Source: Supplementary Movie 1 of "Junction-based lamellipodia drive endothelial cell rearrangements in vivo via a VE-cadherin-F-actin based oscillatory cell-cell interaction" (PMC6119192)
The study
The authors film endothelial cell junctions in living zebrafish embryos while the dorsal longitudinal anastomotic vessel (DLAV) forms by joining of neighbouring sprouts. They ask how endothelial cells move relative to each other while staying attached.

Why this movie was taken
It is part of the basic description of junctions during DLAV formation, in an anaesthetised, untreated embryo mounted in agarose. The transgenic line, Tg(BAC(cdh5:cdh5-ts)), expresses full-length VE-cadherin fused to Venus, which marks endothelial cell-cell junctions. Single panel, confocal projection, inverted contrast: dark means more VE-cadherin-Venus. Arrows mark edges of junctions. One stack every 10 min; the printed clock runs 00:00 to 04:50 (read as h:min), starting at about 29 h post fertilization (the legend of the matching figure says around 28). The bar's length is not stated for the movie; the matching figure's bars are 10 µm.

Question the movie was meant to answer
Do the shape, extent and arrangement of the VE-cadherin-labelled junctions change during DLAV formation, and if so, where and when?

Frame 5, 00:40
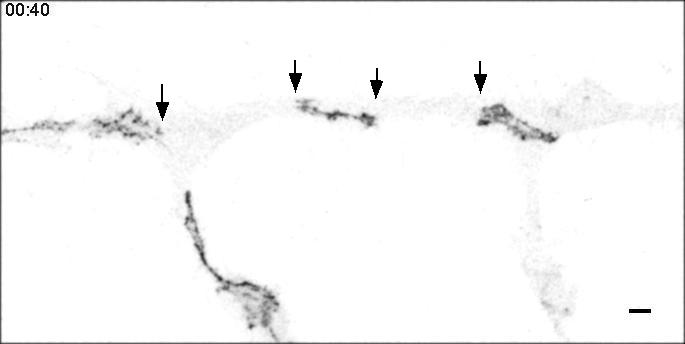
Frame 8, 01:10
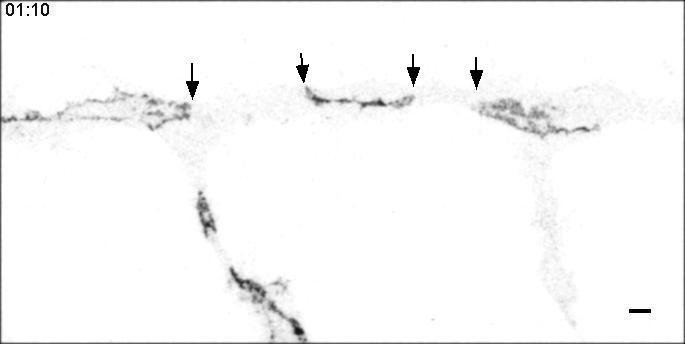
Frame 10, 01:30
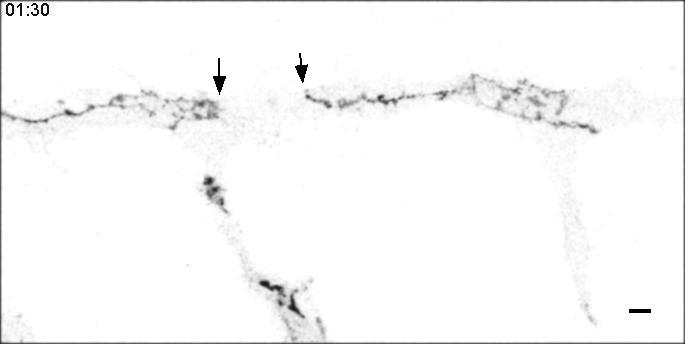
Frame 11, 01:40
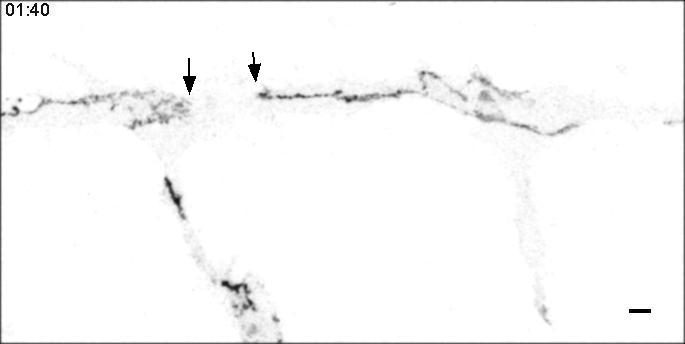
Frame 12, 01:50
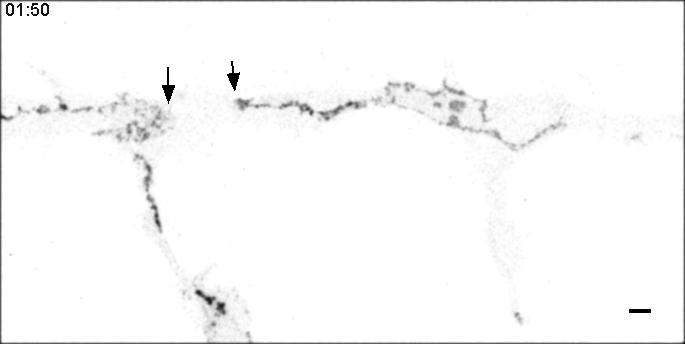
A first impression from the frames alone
The right gap fills in one jump, while the left gap closes slowly and stalls. Seen: between the marked edges, the right gap shrinks unevenly from about 98 to 47 image pixels over the first 70 min. The remainder, about three scale-bar lengths, is then crossed by a thin continuous VE-cadherin line within one 10-min step. The left gap instead takes until 03:50, and its last bar-length or so takes about an hour. Inference: the last part of the right gap may not have closed by steady edge advance. Cells may already have overlapped there with too little VE-cadherin to detect, and cadherin then filled in along the whole border. Alternatives are a fast protrusion or zippering from both ends. If so, the visible edge of VE-cadherin would not be the true cell edge, which matters for any speed measured from these edges.

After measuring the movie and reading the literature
Last stretch between two vessel junctions closes quickly
In one of two gaps filmed in one zebrafish embryo, two patches of cell-to-cell adhesion protein creep towards each other for an hour, and then the last 25 micrometres or so is bridged between two frames ten minutes apart by a thin, beaded line; how it forms was not seen.

The DLAV forms when neighbouring sprouts touch and their junctions lengthen until separate contacts join. In this movie two gaps can be followed. One of the two closes with a large last step; the other does not.

What cannot be settled comes first. Whether tips grew or a border filled in needs frames between 01:10 and 01:20, z-stacks and a cell-edge label. None is available, and none of the five other movies opened shows a gap closing.

What is seen: the right gap falls from 128 to 65 px over frames 1-8, with one step as large as 26 px. It then goes from 55-58 to 5-7 px at low thresholds, or from 65 to 24 px at a stricter one. With a 10 um bar, about 25 um remained. The bridging line is thin and beaded and drops to background near its middle. The last step is 1.6-2 times the largest earlier one. Drift is shared by both intersegmental vessels.

Was a line already there? The best path across the gap scored 12 in frame 8 and 55 in frame 9, and 11-13 in frames 5-7. But frame 8 is slightly above every junction-free window (8-10), and the gap area is a little brighter than free vessel. Pasting in the frame-9 line shows detection at about 10-20% of its strength, and about 30% in the weakest stretch. So no bright line was present; a diffuse film remains possible.

I favour fast extension of existing tips, at 55%. The line tapers from both contacts, summed signal does not rise, and two thin VE-cadherin spikes of 7-9 um appear in this movie. Against it: 25 um in 10 min far exceeds hour-averaged elongation of about 0.16 um/min, neither spike is long enough, Movie 2's tip moves a few um in 19 min, the weak spot shifts by frame 10, and no tip is caught in transit. Prior overlap with later filling gets 20%.

The left gap lingers at one to two bar lengths from 02:10 to 03:00 and is not closed until 03:50. It lies at a branch point where the left contact is rebuilding, so the two gaps are not equivalent.

The paper's Fig. 1 shows the right gap open at 1 h and closed at 2 h, and the text reports high variability between segments and stepwise junction advance. I found no mention of this step. Overlap that later becomes junction is known. This is one event in one embryo, of a known kind.

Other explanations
1. First reader's idea: cells already overlapped with too little VE-cadherin to see, which then filled in. About 20%. For: the stretch appears in one sample; VE-cadherin is diffuse in JBLs before a new ZO1 junction; frame 8's gap lies slightly above all nine null windows and its area is brighter. Against: the gap's own path score did not rise over frames 5-8; the frame-9 line is graded; summed signal does not rise. No cell-edge marker, so untested.
2. Another junction, or one dim or deep in z, entered the projection, or the intervening cell withdrew suddenly. About 15%. For: a projection of a moving embryo. Against: both ISVs and contacts stay visible with no brightness change. No z data, so untested.
3. Tissue movement drew the contacts together. About 3%. Against: both ISVs move together and the line fills the space.
4. Chance alone: uneven steps in two gaps will give one largest step. About 7% as a full account; the last step is only 1.6-2 times the largest earlier one.

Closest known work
Nearest: PMC6119192 (source; opened): same movie, stepwise junction elongation by JBL, VE-cadherin ahead of ZO1, variable segment timing. Left as new: only the size and timing of the last step in one gap.
PMC5738342 (2017; opened at passages): lamellipodia overlap the neighbouring cell, form VE-cadherin plaques, then integrate into the junction; the general 'overlap first, line later' mechanism, in cultured endothelium and sprouts, not between two DLAV contacts.
PMC8380458 (Rasip1, 2021; opened at passages): VE-cadherin-Venus patch-to-ring change and ring elongation in anastomosis; no final-gap timing in the passages read.
PMC11550478 (2024; abstract opening only): outward flow of junctional complexes; not gap closure.
Sauteur 2014, Herwig 2011 and Lenard 2013 are cited by these papers; not opened, so a report there is possible.

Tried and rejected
Bright hidden line at 01:10: best-path search with junction-free null and injected positive control; none found, though frame 8 is slightly above null. Brightness change: none. Tissue movement: ISVs drift together. Arrow placement: the signal-based gap agrees. Bulk arrival of VE-cadherin: summed signal flat. Fixed meeting point: not supported. Movie 2 as a 1-min test: gaps do not close (early tip readings overlap the arrows, and its bar is taken as 5 um from Fig. 2). Movies 8 and 9 crop a single junction tip; Movies 3 and 5 show no such closure in the frames viewed. Not run: a test separating a faint line from diffuse brightness in the frame-8 gap. First registration script returned nothing; redone.

